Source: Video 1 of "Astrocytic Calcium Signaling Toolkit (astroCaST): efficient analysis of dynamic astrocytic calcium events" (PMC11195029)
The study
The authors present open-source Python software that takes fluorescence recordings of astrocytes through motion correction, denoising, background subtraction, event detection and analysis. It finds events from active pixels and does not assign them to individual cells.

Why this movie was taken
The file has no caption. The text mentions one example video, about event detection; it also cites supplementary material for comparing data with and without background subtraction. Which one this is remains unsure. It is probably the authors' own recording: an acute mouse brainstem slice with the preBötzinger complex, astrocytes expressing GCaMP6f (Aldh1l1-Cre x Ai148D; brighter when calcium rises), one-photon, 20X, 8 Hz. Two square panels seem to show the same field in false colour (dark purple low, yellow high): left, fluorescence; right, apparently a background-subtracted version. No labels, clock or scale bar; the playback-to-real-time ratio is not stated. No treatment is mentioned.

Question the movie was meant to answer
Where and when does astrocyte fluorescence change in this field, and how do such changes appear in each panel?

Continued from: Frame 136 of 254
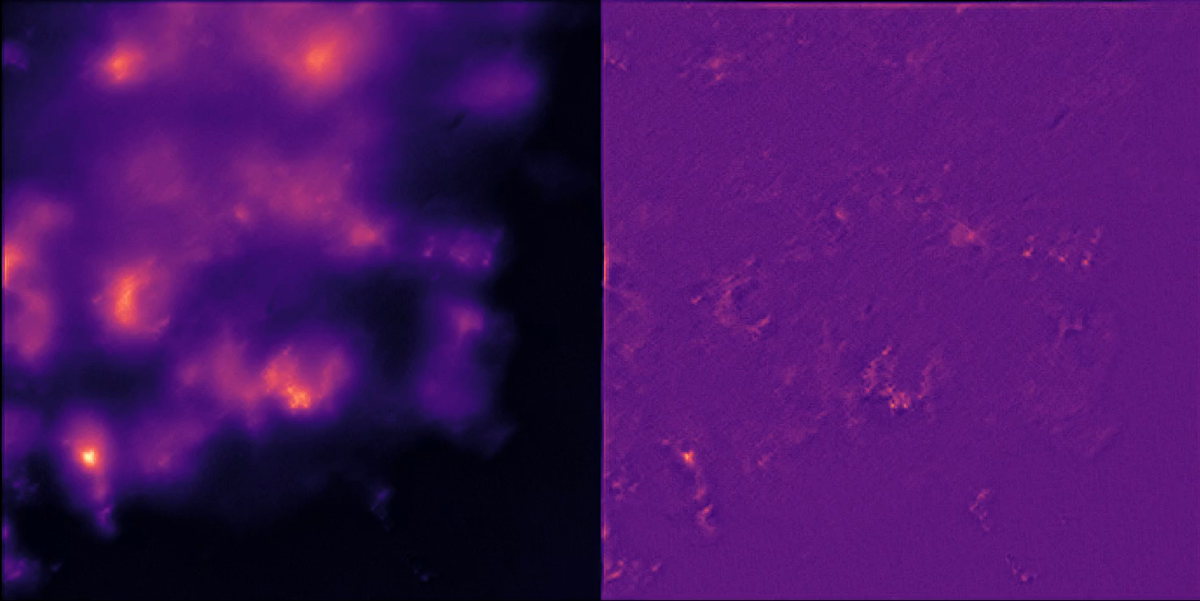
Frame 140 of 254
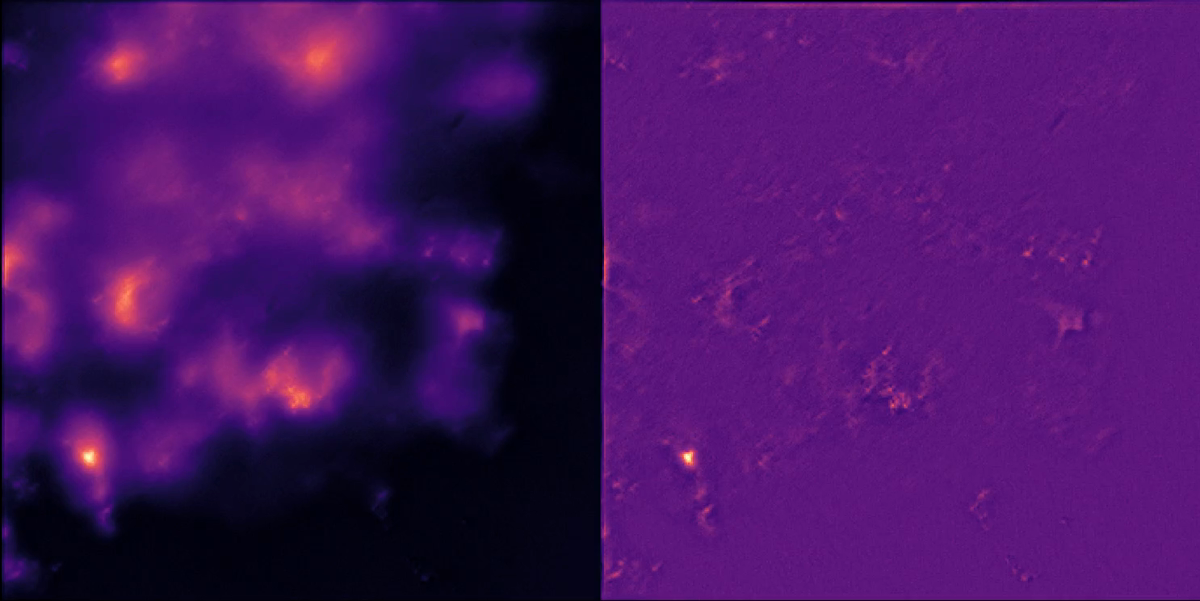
These frames show the opening of the recording again, and they resolve it more clearly. The central soma-like astrocyte is clearing calcium: its GCaMP6f signal falls gradually in plain fluorescence from the first step, while its subtracted core is already gone by the next frames. The subtraction settles across the whole field at the same time, so the gradual plain decline is the better guide to how fast pumps work. The event must have begun before the recording's first frame, since no rise is seen. The smaller spot nearby dims too.

The soma-like cell near the dark flank brightens over about three frames, its soma and short extensions filling after subtraction, and the intense spot brightens and widens. Both match frames 20 to 24, as does the timing between them. They are therefore not new activations, and they say nothing about refilling of stores between events.

The granular cluster holds its shape, the processes beside the intense spot stay unresponsive, and no front links the falling and rising cells.

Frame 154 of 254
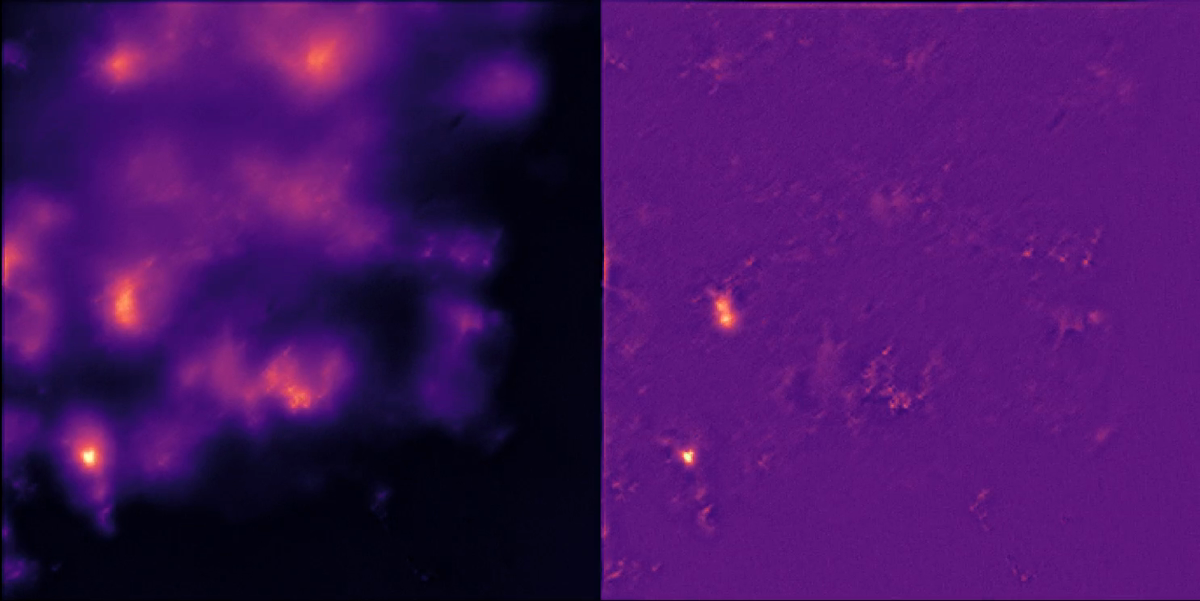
Calcium peaks again on screen in the intense spot, and the second showing confirms its course. The subtracted GCaMP6f core is highest around frames 144 to 148, a short extension lights beside it, and the core shrinks while the extension lingers to about 152. Release in the probable soma may have triggered IP3 receptors in that process, or calcium may have diffused into it. The string of processes on the core's other side does not respond, so the spread is selective. In plain fluorescence the core peaks later, near 150 to 152, and hardly declines.

The two-lobed astrocyte starts to rise at one end of its core near frame 145 and becomes strong by 152 after subtraction. Plain fluorescence gains only a few per cent, so subtraction exaggerates the contrast. Its start overlaps the spot's peak, but no signal bridges them.

The soma-like cell near the dark flank winds down while a small site beside it, perhaps its own process, brightens. Further along that flank a diffuse cell climbs steadily in plain fluorescence, before subtraction shows anything. All this repeats frames 25 to 38.

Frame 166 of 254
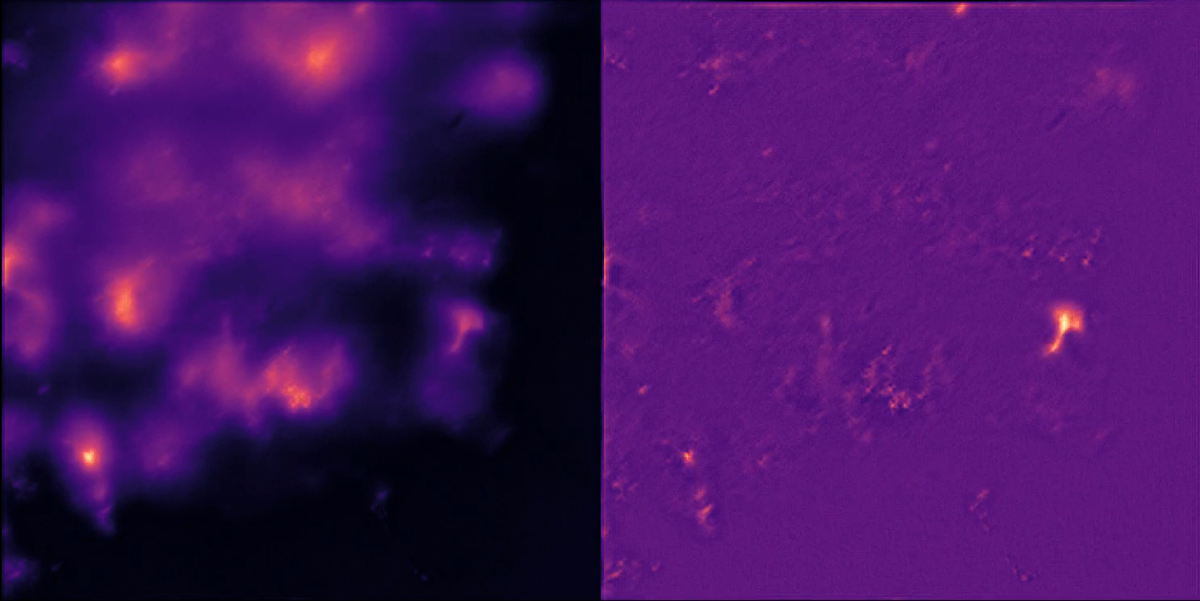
The soma-like astrocyte near the dark flank fires its strong event, the one already seen around frame 47, shown again. Subtracted GCaMP6f signal starts rising around frames 156 to 158, includes the whole process by 160, peaks near 164 and has barely declined in the soma by 166. Plain fluorescence confirms the rise and shows the process turning down first, with the soma still high. Soma and process therefore fill nearly together but empty at different rates.

The small site beside the cell fades as the cell lights up, which weakens the idea that it is this cell's own process, unless subtraction hides it.

The two-lobed astrocyte winds down after subtraction and more slowly in plain fluorescence, so its calcium probably remains partly raised. A diffuse cell further along the flank swells at 158 to 164 after subtraction, but in plain fluorescence it had risen earlier and stays high. From about 164 the string of processes below the intense spot brightens, and a small edge site begins to flare. No front connects these sites.

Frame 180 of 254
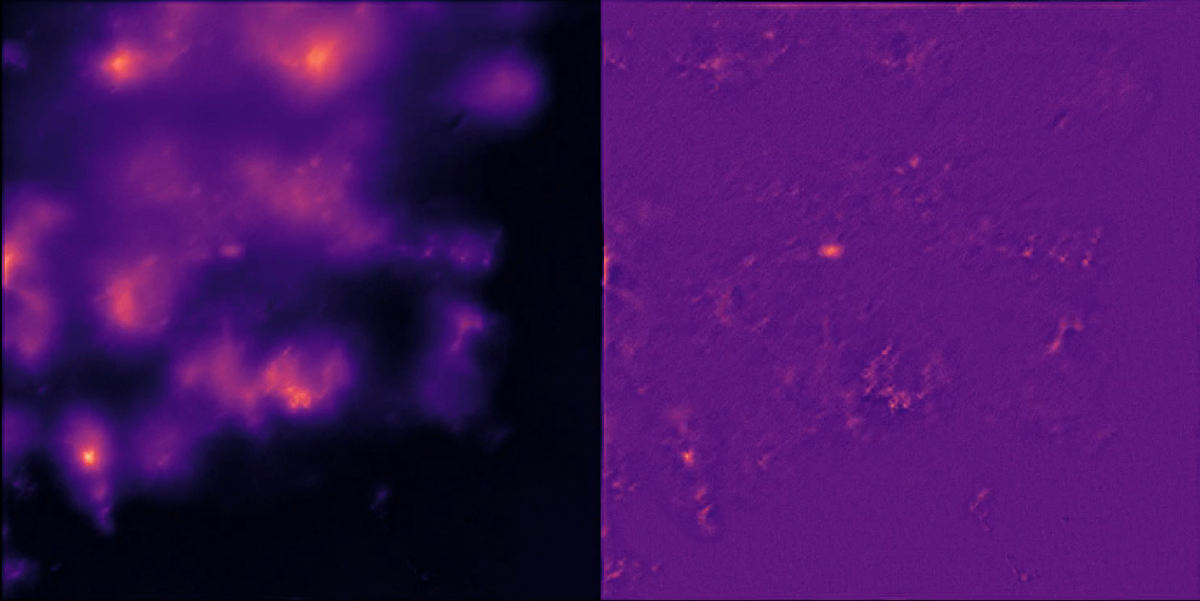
The soma-like astrocyte near the dark flank clears its strong event, and its process then rises alone. The subtracted GCaMP6f signal in the soma is still high at frame 168 and is a faint outline by about 176, with plain fluorescence falling more slowly. The process fades ahead of the soma, reaches a low near 176, then brightens again to frame 180 in both panels while the soma keeps dimming. A process-only rise of this kind suggests local release or entry that does not recruit the soma. Both changes repeat frames 51 to 64, so they add clarity, not a second sample.

The two-lobed astrocyte dims gradually in plain fluorescence, so calcium that lingered there is probably being pumped away. The string of processes below the intense spot and the small edge site both peak near 168 and fade.

In the central tissue a compact spot absent at 178 is bright at 180 in both panels, while a fainter one farther off emerges from 178. The bright spot's abrupt onset and small size fit a microdomain with local channel opening. Nothing visible bridges the two, and the granular cluster stays steady.

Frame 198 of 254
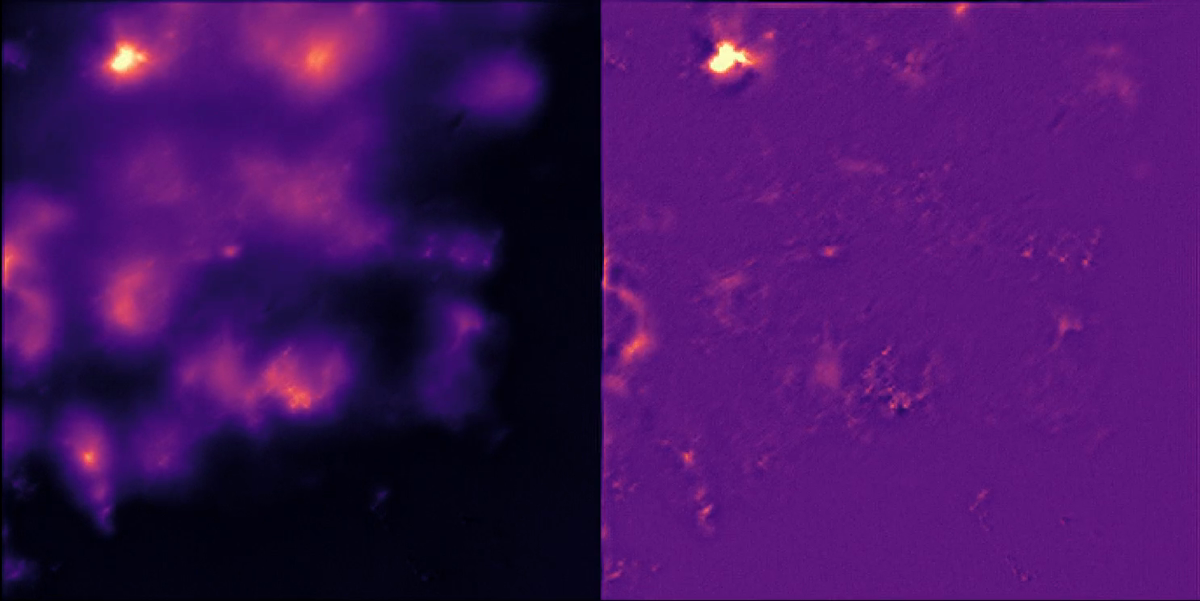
A cell-wide calcium event takes over from a microdomain event. The central spot's GCaMP6f signal peaks around frames 183 to 186 and is a faint remnant by 198 after subtraction, while a second spot nearby appears at about 186 and fades by 195. An astrocyte far from the dark flank then brightens, with one branch clear after subtraction at 189 before the core becomes intense by 192. Release may therefore start in a process and then recruit IP3 receptors in the soma; in mouse hippocampus, too, many events run from distal processes toward the soma and some fail to reach it [PMC11089000]. The curved band at the tissue edge brightens from about 189, and by 198 its signal is concentrated at one end, as if activity shifts along a process or endfoot.

The process of the soma-like cell near the dark flank fades again without any response from its soma.

This order, and even the spacing, matches frames 65 to 82 about 116 frames earlier, so the branch-before-soma sequence is one event seen twice and not two independent ones.

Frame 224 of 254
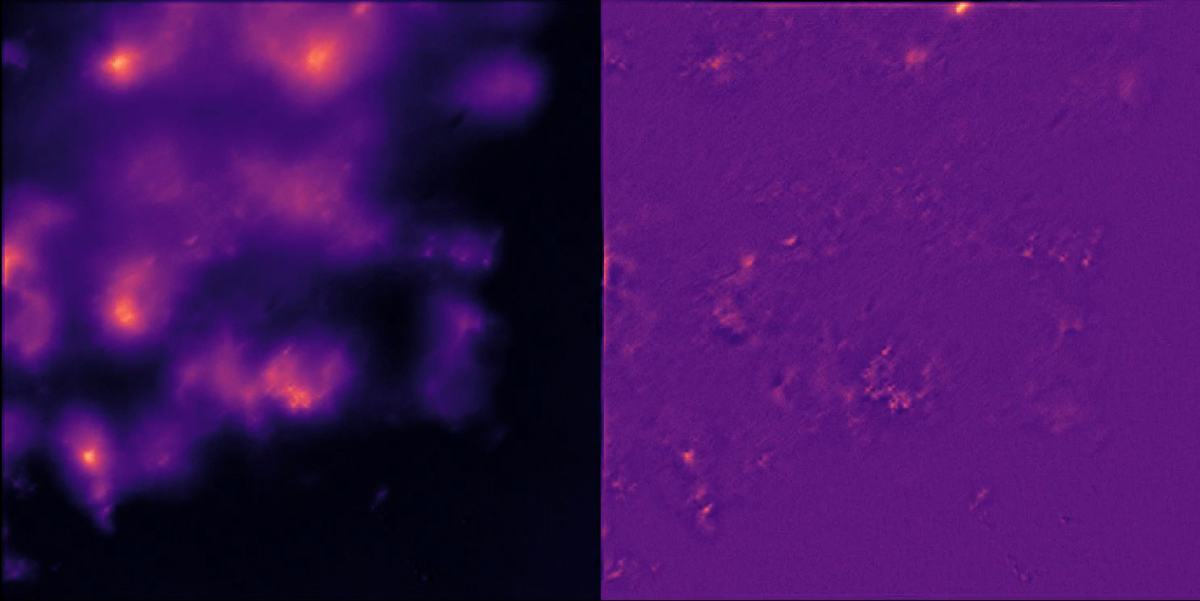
The strongly activated astrocyte is clearing its calcium. In plain GCaMP6f fluorescence its branches dim first and its soma declines gradually through frame 224, as SERCA and membrane pumps would produce, though the soma's peak is cut off by the display range. The subtracted signal collapses much faster, mostly between frames 202 and 211. The curved band fades by about 211, its last active end included. The soma-like cell near the dark flank fires weakly, highest around 202 to 211 and mostly in the soma. The small site at the tissue edge flares near 202 and again from about 217.

All this repeats frames 82 to 108 at the same 116-frame offset, supporting a replay rather than fresh activity.

The two-lobed astrocyte's core brightens in plain fluorescence to about frame 220 while its subtracted pit deepens to about 215. By 224 the pit has largely filled although the core remains bright, so the filling of the pit does not itself show falling calcium. Two small spots also emerge beside this cell, perhaps microdomains in fine processes; nothing visible connects them to its core.

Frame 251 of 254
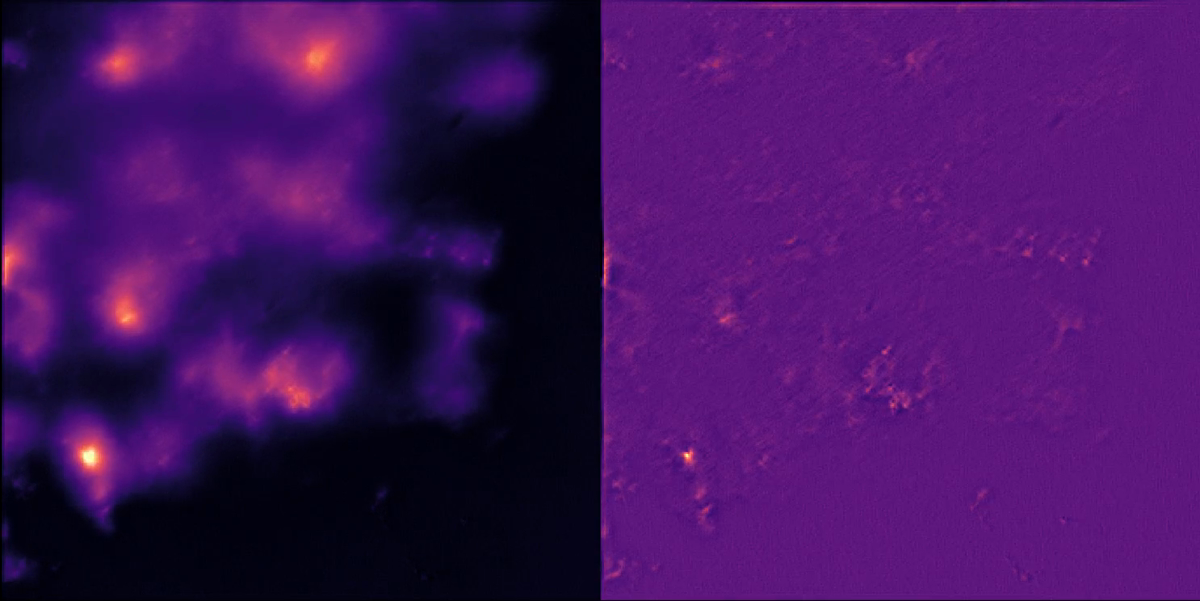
Calcium builds slowly in the intense spot, probably a soma, while activity elsewhere dies down. Its GCaMP6f core brightens from frame 224 to about 247 and then levels off, strongly in plain fluorescence but only weakly after subtraction, as a slow signal would if the background estimate follows it. The soma-like cell near the dark flank rose within about three frames, so this gradual climb suggests sustained entry or repeated small releases slightly outpacing the pumps, rather than one regenerative burst. The adjoining processes show no event of their own, so the signal remains local.

The two-lobed astrocyte's core dims modestly by about 229, and the two small spots beside it fade; over the last frames the core gains a few per cent again. The tissue-edge flare is gone by 233 to 237. A diffuse patch at another edge and a faint rim around the granular cluster appear around 229 to 237, then weaken.

All this matches frames 108 to 135, so the slow rise is one recorded event shown twice.

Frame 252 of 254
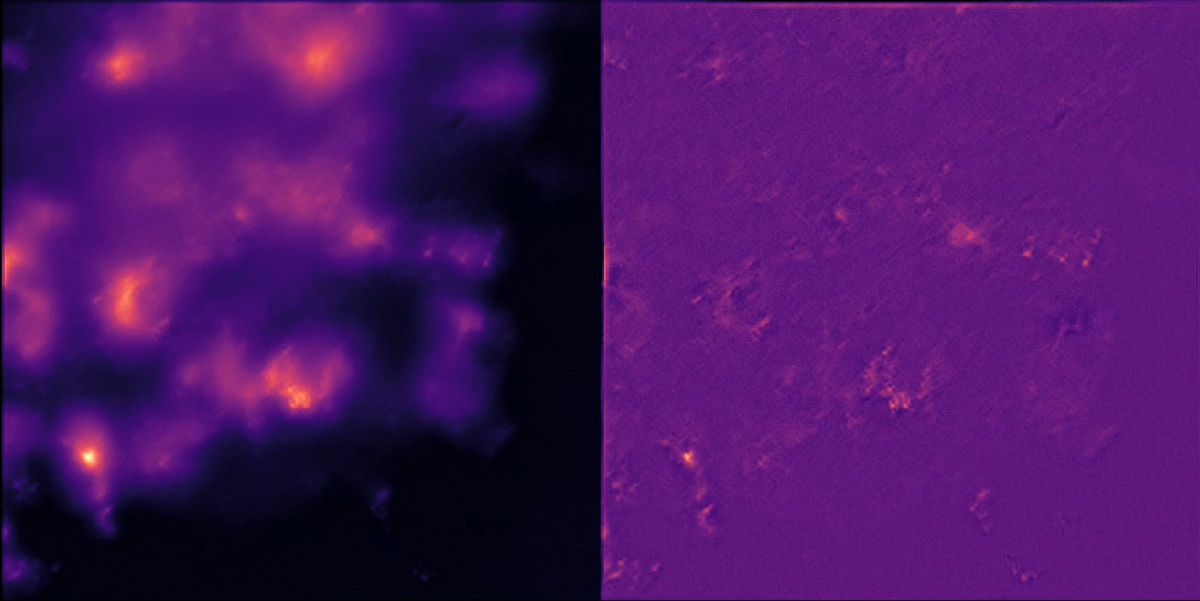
The astrocytes have most likely not changed state together here; the recording has probably restarted. Within one frame step, a soma-like patch with fine processes and a smaller spot reappear in the central tissue. The intense spot's GCaMP6f core shrinks, and the two-lobed astrocyte swaps its compact subtracted core for a ring. The same set of changes appeared at frame 136, and the pattern is that of the opening image, so this is the same starting state and not a new synchronous calcium event.

The soma-like cell near the dark flank turns darker than its surroundings after subtraction although it brightens in plain fluorescence, so its calcium has not evidently fallen; in the first frames the subtraction is a poor guide. Plain fluorescence is higher across almost the whole tissue, granular cluster included, by about a fifth. The same smooth dimming ran through both showings and is undone at each restart, as bleaching of GCaMP6f or drifting illumination in the original recording would explain.

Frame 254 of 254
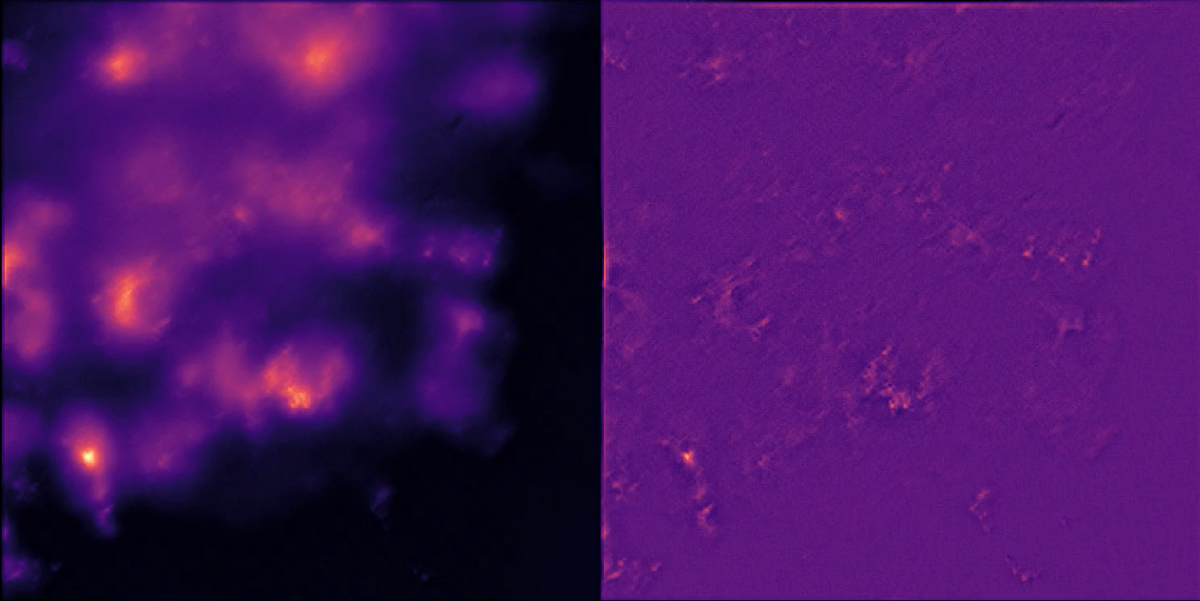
Calcium is falling in the central soma-like astrocyte, probably as SERCA and membrane pumps clear an event that began before the recording's first frame. After subtraction its body fades stepwise over these frames to a faint remnant, while plain GCaMP6f fluorescence dims by only about a twentieth. The granular cluster and the intense spot also lose some subtracted signal with little change in plain fluorescence, so the background estimate is settling across the field and exaggerates the speed of the fall.

The soma-like cell near the dark flank changes the other way: its dark surround fills and its outline becomes brighter than the background, with a slight gain in plain fluorescence against a tissue that is not brightening. Calcium may be starting to rise there, although the settling background contributes to the subtracted change.

This is the opening stretch for a third time, so it supports the replay and adds no new event.

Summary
These are probably GCaMP6f-expressing astrocytes in a brainstem slice. Their calcium likely rises through IP3-driven release or membrane entry and falls as pumps clear it. The movie shows one recording: a held opening image to frame 19, one pass to 135, a replay from 136 (offset about 116 frames) and another restart at 252. Only one set of events counts. Overall fluorescence falls about 17% in each pass and resets, as bleaching or lamp drift would produce.

Astrocytes acted mostly on their own schedules. The central soma-like patch was already fading at the start. The intense spot rose fast around frames 26–33, then climbed slowly from about 96 to a plateau at 130–135. The soma-like cell near the dark flank filled soma and process around 47, fired in its process alone around 66, and mostly in its soma around 91–96. A central microdomain flared from 62 to about 100. An astrocyte far from the flank lit one branch from 72, then soma and other branch by 77, and declined through 105. The string of processes below the spot flared at 52, and one tissue-edge site at 52, 84 and 109. No travelling wave appeared.

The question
Partly answered. Changes occur in cell bodies, branches, tiny spots and tissue-edge sites; the granular cluster's core stays nearly constant.

Plain fluorescence shows sustained levels, but halos, bleaching and resting brightness hide small events. Subtraction reveals compact events and fine processes, but favours fast changes: it shortens prolonged signals, dates slow ones late (further flank cell, plain from 23, subtracted from about 38), turns a rising core into a dark pit (around 102–105) and is unreliable in the first frames. Neither panel alone is sufficient.

Real durations, cell boundaries and triggers remain unknown. The paper's other video steps through this recording in roughly 190 distinct images against about 117 here, so frames are skipped; at 8 Hz that would mean at least about 23 seconds.

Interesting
1. The flank cell used its compartments in three combinations: soma and process (42–59), process alone (60–73), mainly soma (86–96). The other video outlines the process-only event separately. Release may be triggered locally and join up only above a threshold. Moderate confidence in the pattern, low in the cause: one cell. Graded IP3 uncaging at process and soma would test it.

2. In the strongly activated astrocyte one branch led the soma by several frames. This fits process-to-soma recruitment known from mouse cortex and hippocampus [PMC11649242, PMC11089000]. Moderate confidence in the order, low in the mechanism, from one event. Faster two-photon imaging with and without type-2 IP3 receptors would test it.

3. The intense spot's slow climb (96–130) exceeded its first event in plain fluorescence, yet gave only a small subtracted signal, and I saw no outline on it in the frames viewed from the other video. Slow, sustained calcium may be systematically missed. High confidence in the mismatch; bleaching would lower the plain signal, so it cannot explain the rise. Focus drift is less likely because neighbours did not follow. A second, calcium-insensitive dye would settle it.

